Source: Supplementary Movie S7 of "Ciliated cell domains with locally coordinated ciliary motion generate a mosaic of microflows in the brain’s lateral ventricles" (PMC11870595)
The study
The authors examine the polarity of multiciliated ependymal cells in fixed lateral ventricular walls, film cilia motion and flow in live explants, and test what neuronal nitric oxide synthase (nNOS) does by comparing wild-type and nNOS-null mice.

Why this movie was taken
It is one of the live recordings of knockout tissue, for comparison with wild type. A freshly dissected, flattened ventricle from an nNOS-knockout mouse was stained with a far-red dye that makes cilia visible (red here) and placed in a chamber with Alexa 488 fluorescent beads (green to yellow-green here; given as 1 or 2 µm) that trace fluid movement. Single panel, widefield fluorescence, 20x or 40x. The methods give 65–120 frames per second for 3–4 s; the exact rate of this 200-frame file is not stated. No clock, scale bar or labels are visible in the first and last frames; the movie was identified from its caption and file number, and its orientation and exact region are not given.

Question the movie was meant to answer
How do cilia move, within and between neighbouring cells, and how do beads move over them, in ependyma lacking nNOS?

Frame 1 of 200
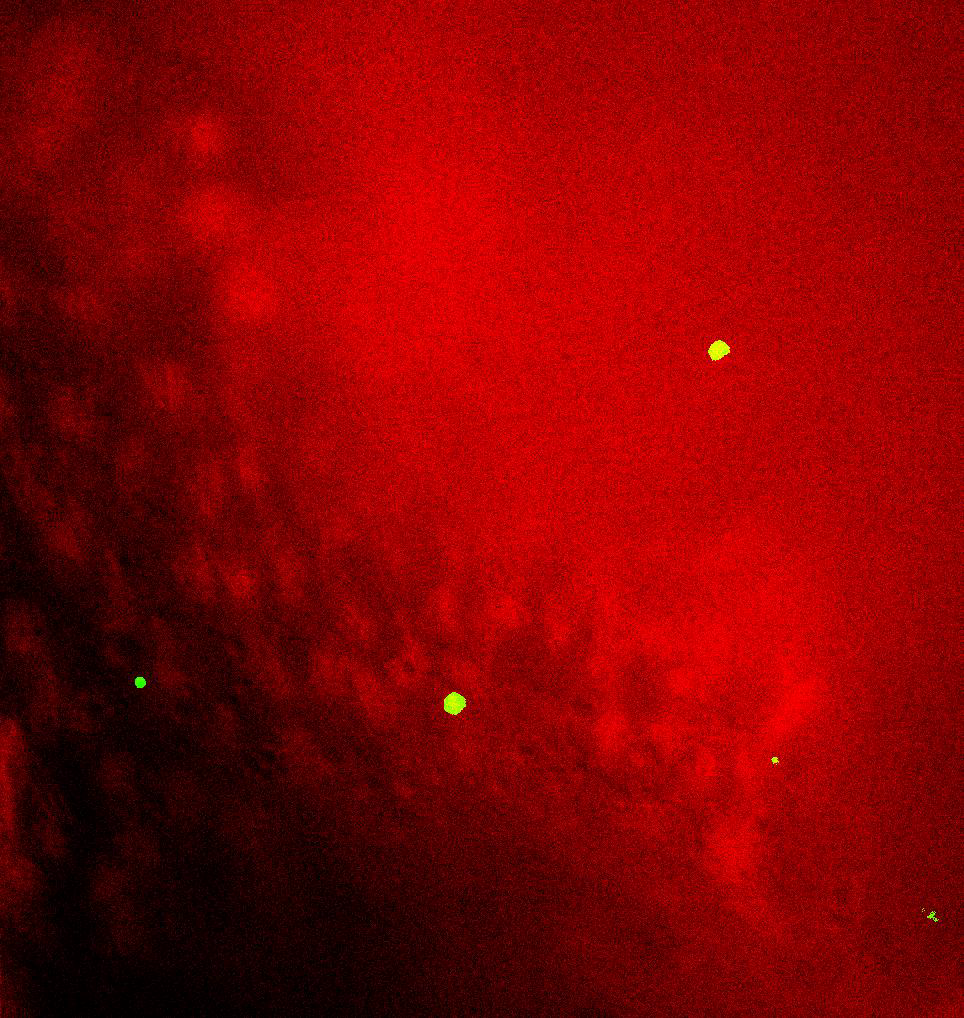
Ependymal cells line the brain's ventricles as a single sheet, and each mature cell carries a tuft of motile cilia on its fluid-facing surface. From other work, dynein motors, powered by ATP, slide the microtubule doublets of each axoneme to bend it. The basal bodies share an orientation within a cell and between neighbours, so the asymmetric strokes add up to directional flow of cerebrospinal fluid near the wall. This tissue lacks nNOS, which makes nitric oxide, a diffusible messenger that could influence cilia through cGMP signalling or protein nitrosylation; loss could alter beating acutely or disturb polarity during development. The recording probes whether tufts still beat, whether they share a direction, and whether they move fluid.

The knockout wall still appears to bear ciliated cells: the cilia dye marks separate small patches, some streaky, along a band of tissue, probably individual tufts. The broad glow beside them is likely out-of-focus tissue or dye, so weak patches there do not mean missing cilia. A few well-separated beads lie over or near the tufts, their differing apparent sizes probably reflecting focus or clumping. One frame cannot reveal beating or flow; bead displacement and changes within tufts must show those.

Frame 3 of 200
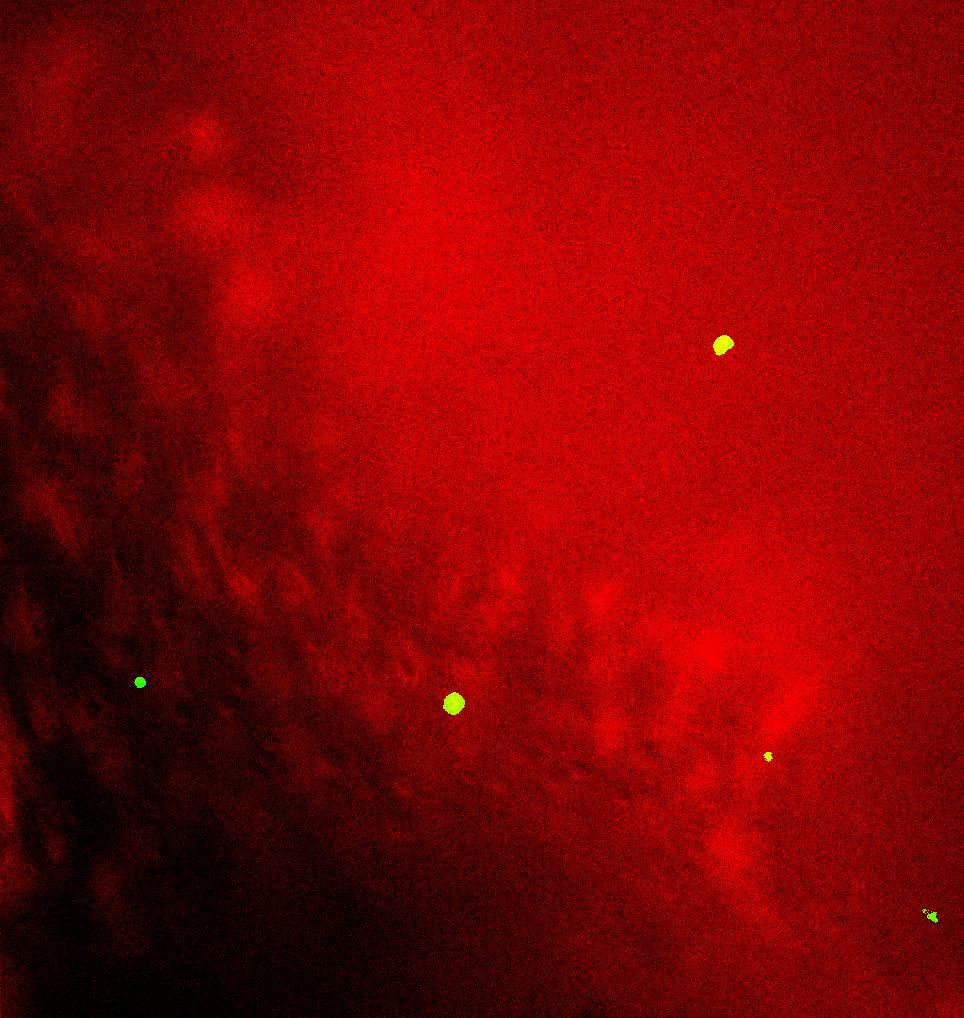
Ciliary tufts on the knockout wall are moving, so loss of nNOS has not abolished motility here. Several patches of cilia dye change shape within two frame intervals: compact spots lengthen into slanted streaks, and others dim or shift. Two beads among them stay put, as do several blurred patches farther along the wall, so tissue drift is an unlikely cause. If the stated frame rates apply, this spans roughly 17–31 ms, a fifth to a third of a beat if these cilia beat near the 11 Hz reported for mouse lateral-ventricle slices at room temperature (PMC2791093). The streaks probably show cilia swinging through the focal plane as dynein bends their axonemes; a full cycle, frequency and shared direction cannot yet be read.

Fluid moves at least locally. The bead over the diffuse glow advances steadily, while the small bead beside a bright tuft takes a kinked path in another direction, shifting by close to its own width at each frame. That is too far for Brownian motion at this frame interval, so nearby strokes are probably pushing it. The stationary beads are probably stuck, so they do not show still fluid.

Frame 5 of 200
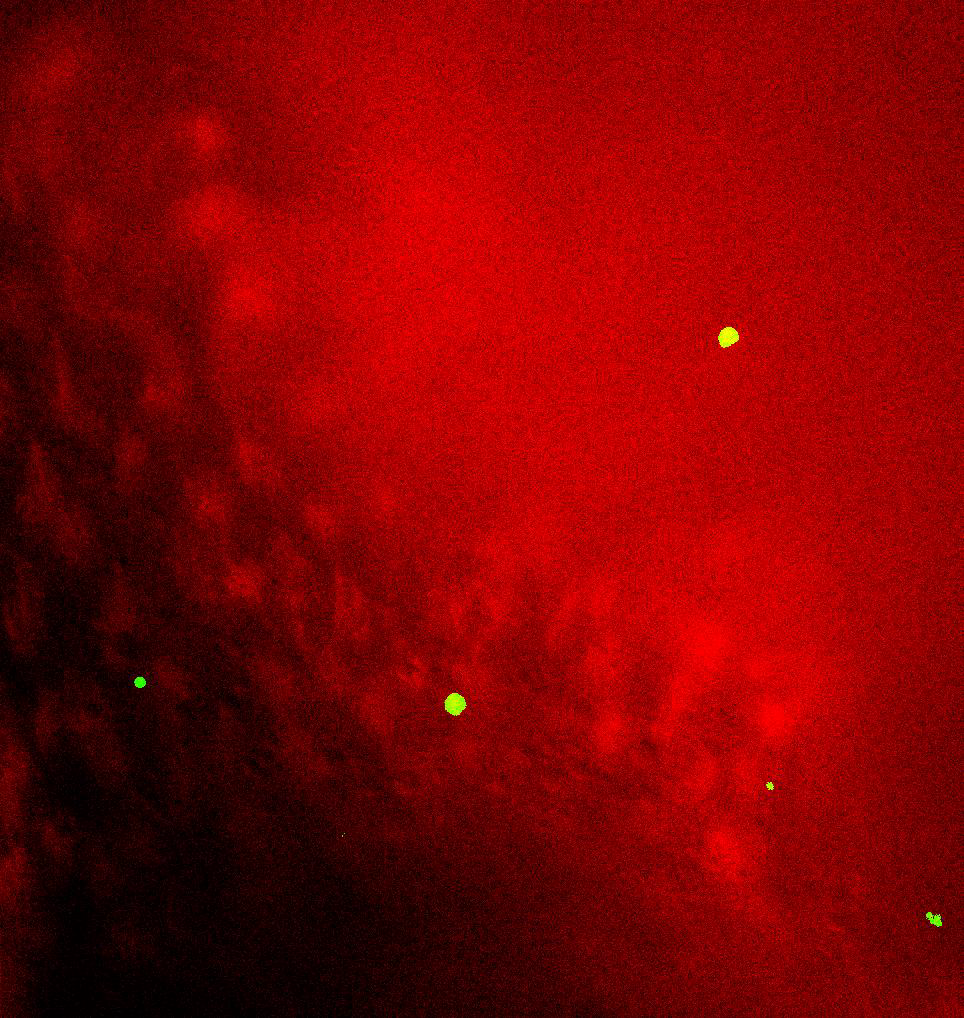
Fluid near the knockout wall is being carried rather than only jostled. The small bead beside the bright tuft now runs nearly straight, covering several of its own widths in two similar steps, whereas Brownian motion of a 1–2 µm bead would cover only about a tenth of its width at the stated frame rates. The bead over the glow keeps its course, but these two travel in roughly opposite directions, and the cluster beyond the tufts creeps along a third. They may sit in different local currents or at different heights; three tracers cannot show that flow is disorganised, or that nNOS loss caused it.

The tufts keep changing shape. Paired streaks give way to rounded patches, and the bright tuft beside the fast bead shortens from a slanted streak into a spot, while a tuft farther along the wall lengthens. Neighbouring cells are therefore probably at different stroke phases, which alone need not mean different beat directions.

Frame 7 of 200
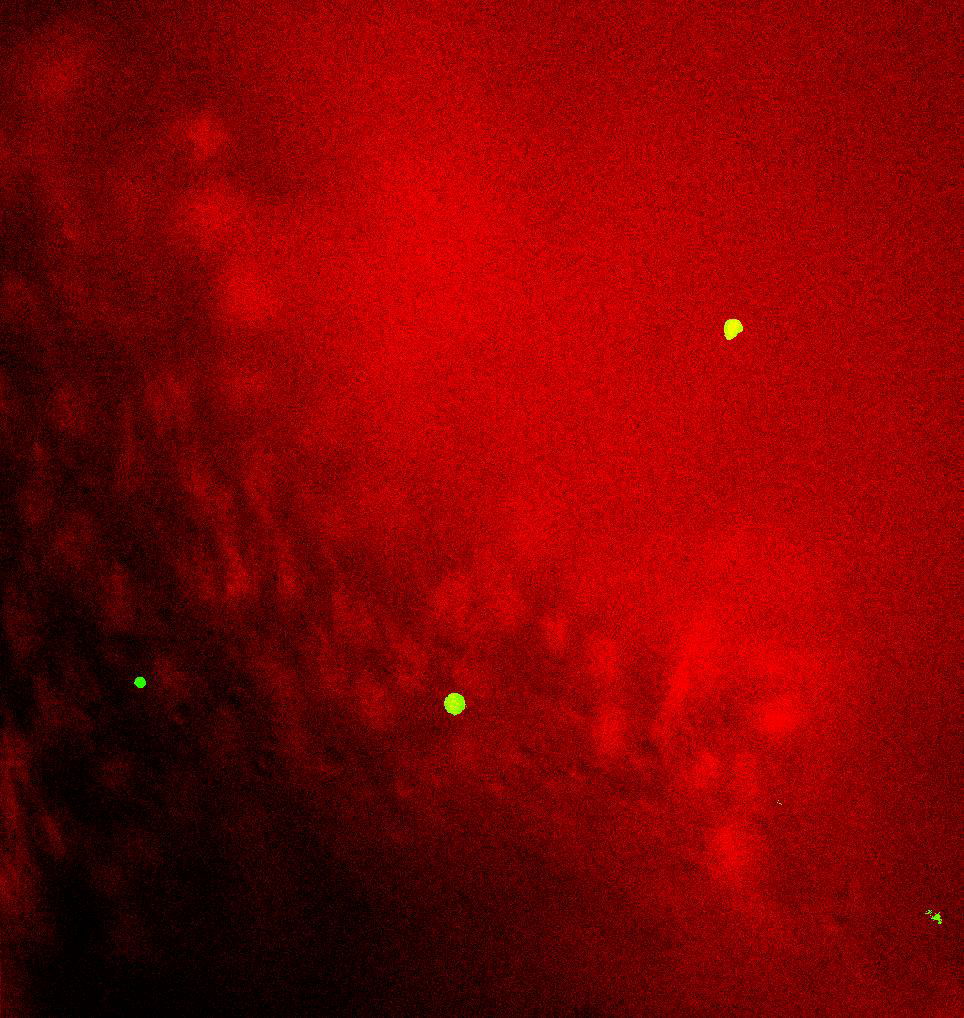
Neighbouring ciliated cells in the knockout wall are bending their tufts along a similar axis, with a short lag. One tuft that was a rounded patch stretches into a slanted streak, and a frame later the tuft beside it does too, leaving several nearly parallel streaks among dimmer patches. The cilia are probably swinging from steep to flatter positions as dynein slides the doublets. The shared slant suggests local alignment survives without nNOS, but a streak shows the beat axis, not which way the effective stroke points. The lag might be metachronal coupling through the fluid, or chance. Tufts here were also streaked at frame 3, but the pattern across the group is now close to the reverse of that one. The two sets of streaks therefore probably belong to opposite halves of one beat, and four frames is not a whole cycle.

The small bead keeps its course, at about twice the speed of the bead over the glow. It has nearly faded away, so flow probably also carries it out of the focal plane; two beads remain stuck.

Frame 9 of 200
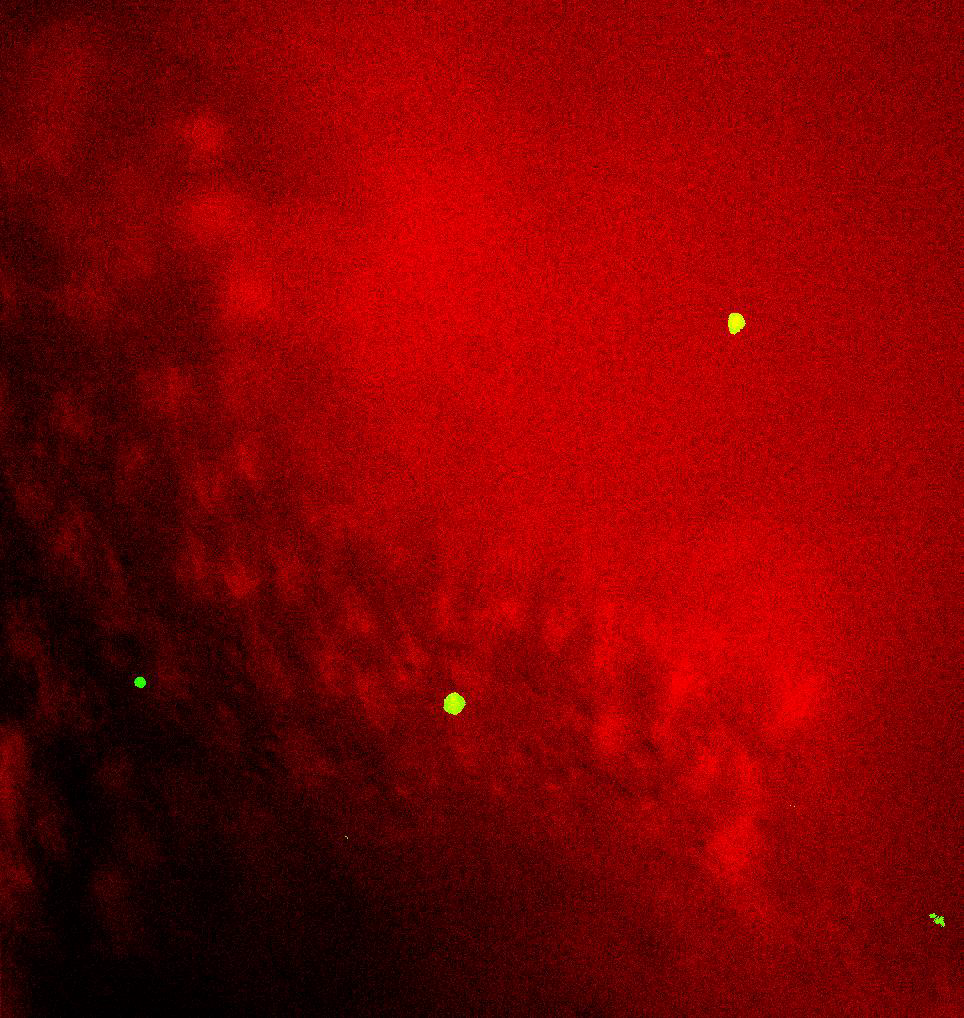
Ciliary tufts in the knockout wall are cycling repeatedly, and one beat now looks complete. The neighbouring tufts that were parallel streaks at frame 7 shorten through frame 8 into rounded patches by frame 9. The group at frame 9 resembles frame 1, whereas frame 5 is close to its reverse, so a full beat takes about eight frames, or 8–15 Hz at the stated frame rates. The streaks at frames 3 and 7 then fall in opposite halves of the beat, probably because both effective and recovery strokes lay the cilia flat.

Beat axis seems shared only locally. A tuft at the far end of the ciliated band stretches into a streak as the others shorten, and it tilts the opposite way from them. Basal-body orientation may turn along the wall, or the curved tissue may be viewed at different angles. Neither implicates nNOS without a wild-type comparison.

The bead over the glow advances slowly on the same course. The small bead is now too faint to track confidently, and two beads stay stuck.

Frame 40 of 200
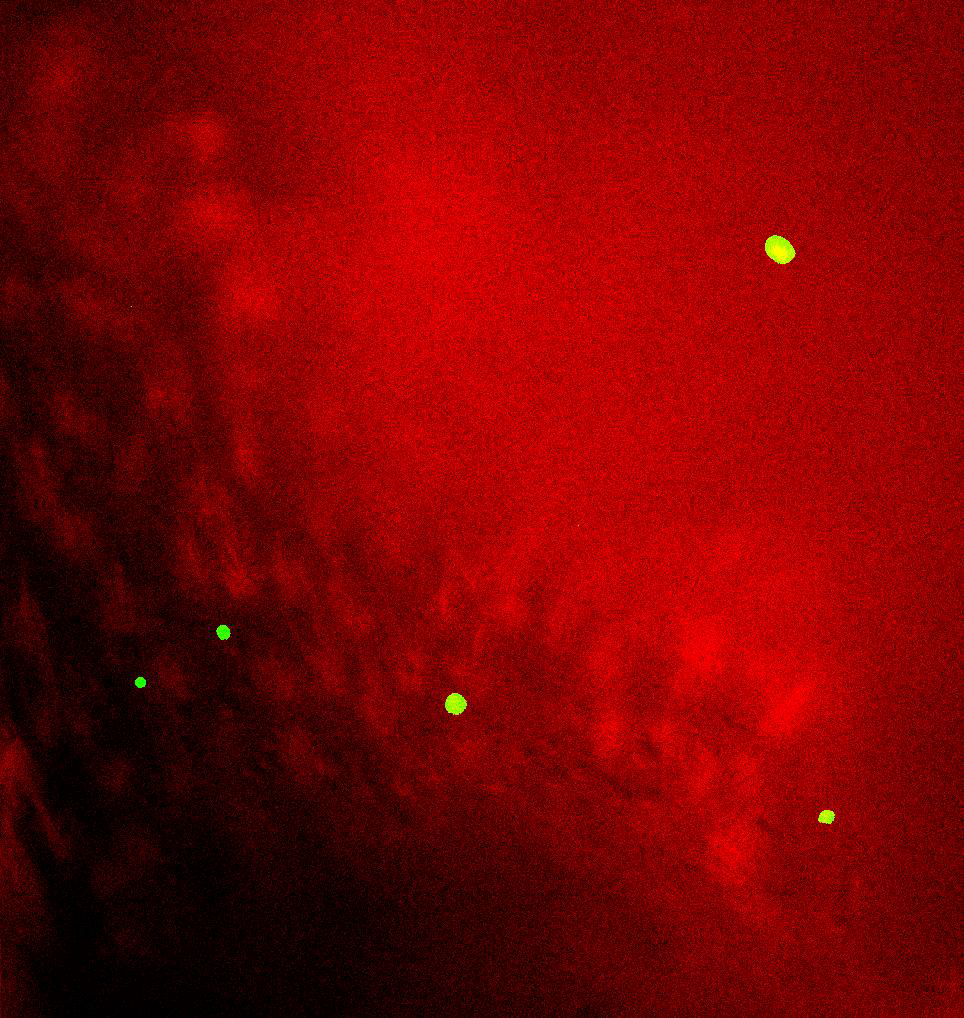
Ependymal cells without nNOS are still beating in a sustained rhythm. Among the tufts beside the small stuck bead, slanted streaks at frame 32 shorten into compact patches around frame 36 and lengthen again by frame 40, when the cilia at the edge of the tissue also lie flat again. The beat stays near eight frames, 8–15 Hz at the stated rates. Tufts in this group keep a similar slant, so local beat axes look stable.

The fluid beyond the tufts is being rocked by each beat. The small bead that faded has evidently come back into focus where its course was leading, and now swings back and forth every nine or ten frames: it recoils at 11–14, surges at 15–21, recoils again around 23–24, and so on. The swings shrink while it drifts slowly away from the tufts, as expected if ciliary pumping weakens with distance. The cluster farther out has left the field.

The bead over the glow holds its course at a few pixels per frame, slightly slower lately. Another bead appears abruptly near the tufts at frame 40, probably carried into focus; its direction is unknown.

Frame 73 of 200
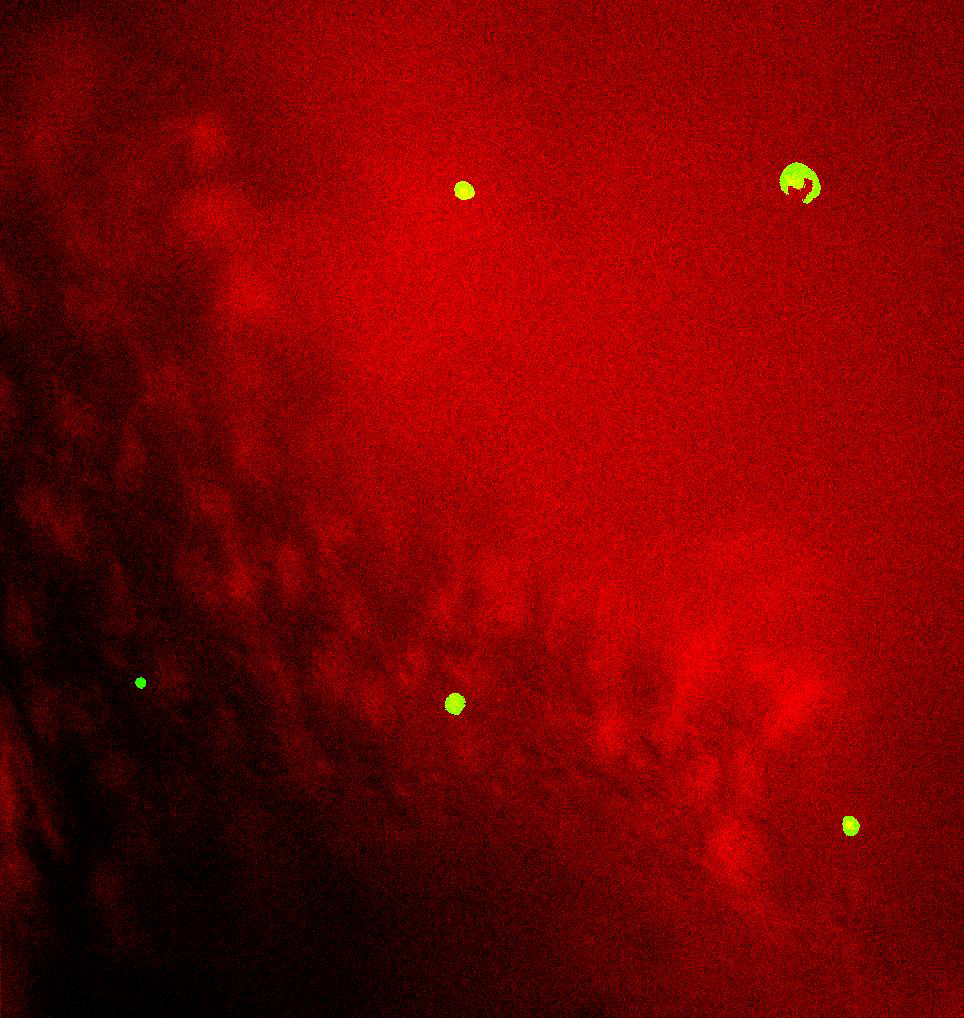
Multiciliated cells in the nNOS-null wall keep their rhythm, with no sign of fading or of a new beat axis. Tufts beside the small stuck bead go from compact patches at frame 65 to slanted streaks around frame 69 and back by frame 73. Cilia at the tissue edge lie flat at frames 65 and 73 but bunch up between, and the bright tuft at the far end also returns to a streak after about eight frames. The cells do not share one clock, however: tufts beside the stuck bead cycle in a little under eight frames and the edge cilia in nearly nine, so they slip steadily out of phase.

Fluid transport persists but stays uneven. The bead over the glow advances at about two pixels per frame and has become a broken ring, probably because it is leaving the focal plane. A second bead came into focus over the glow around frame 44 and drifts along a broadly similar course at one to two pixels per frame, so the slow current there no longer rests on one tracer. The bead beyond the tufts still creeps away. The one that appeared near the tufts at frame 40 shifts for three frames, reappears briefly at 50–51 and is gone, so it was probably suspended rather than stuck.

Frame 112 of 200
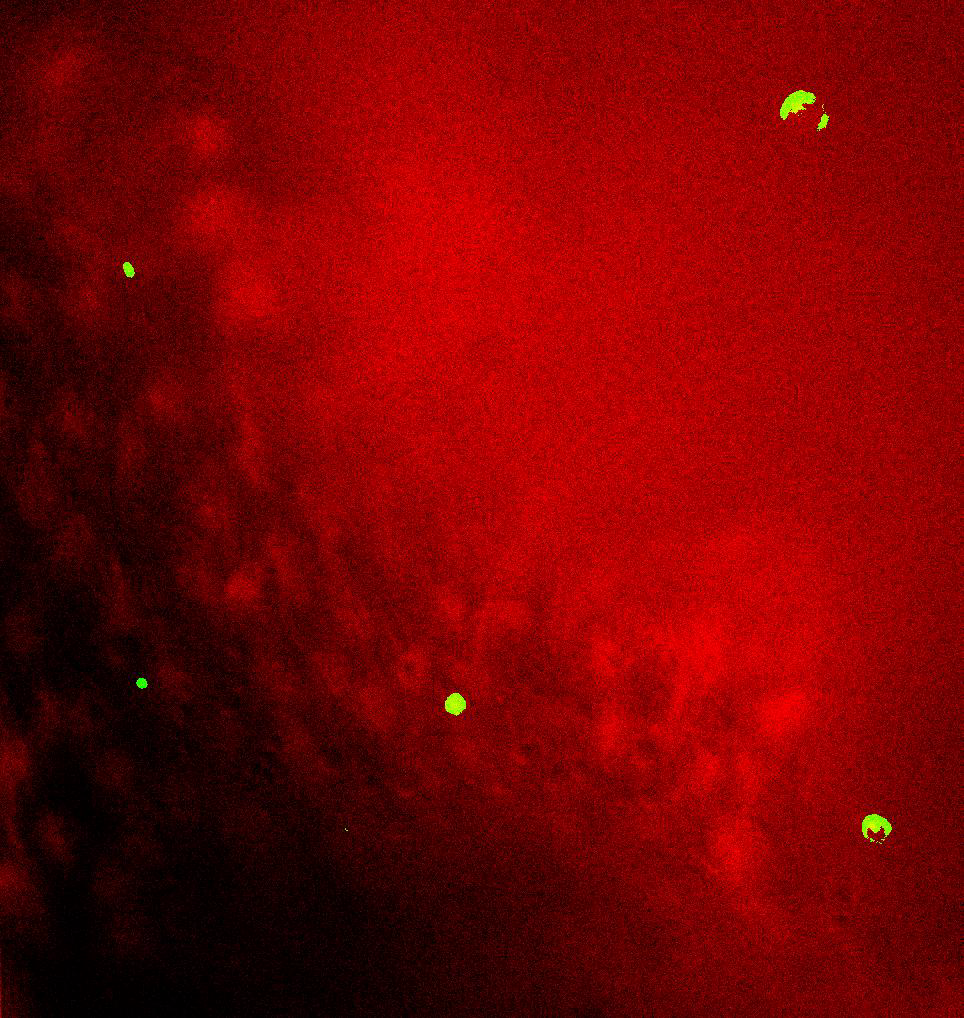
Cilia on the nNOS-null wall are still driving fluid, and one new bead now shows that flow as pulses. Entering past the opposite end of the ciliated band from the bright far tuft, it lunges forward at frames 104–106, stalls and slips back slightly by 108, then surges again around 110 and slows. It is smeared into a streak while moving fast. Its net path runs roughly along the slant of the nearby tufts, so it is probably in the layer swept by cilia, pushed by effective strokes and held back during recovery. That offers a first hint of stroke direction here, from one tracer.

The two surges come about five frames apart, while tufts beside the small stuck bead still cycle in about eight; the bead crosses cells at different phases, so one interval need not match the beat.

The bead over the glow moves roughly the opposite way at less than a tenth of the net speed, consistent with slower return flow farther from the cilia. The second bead over the glow blurred and faded by about frame 94, so it probably left the focal plane.

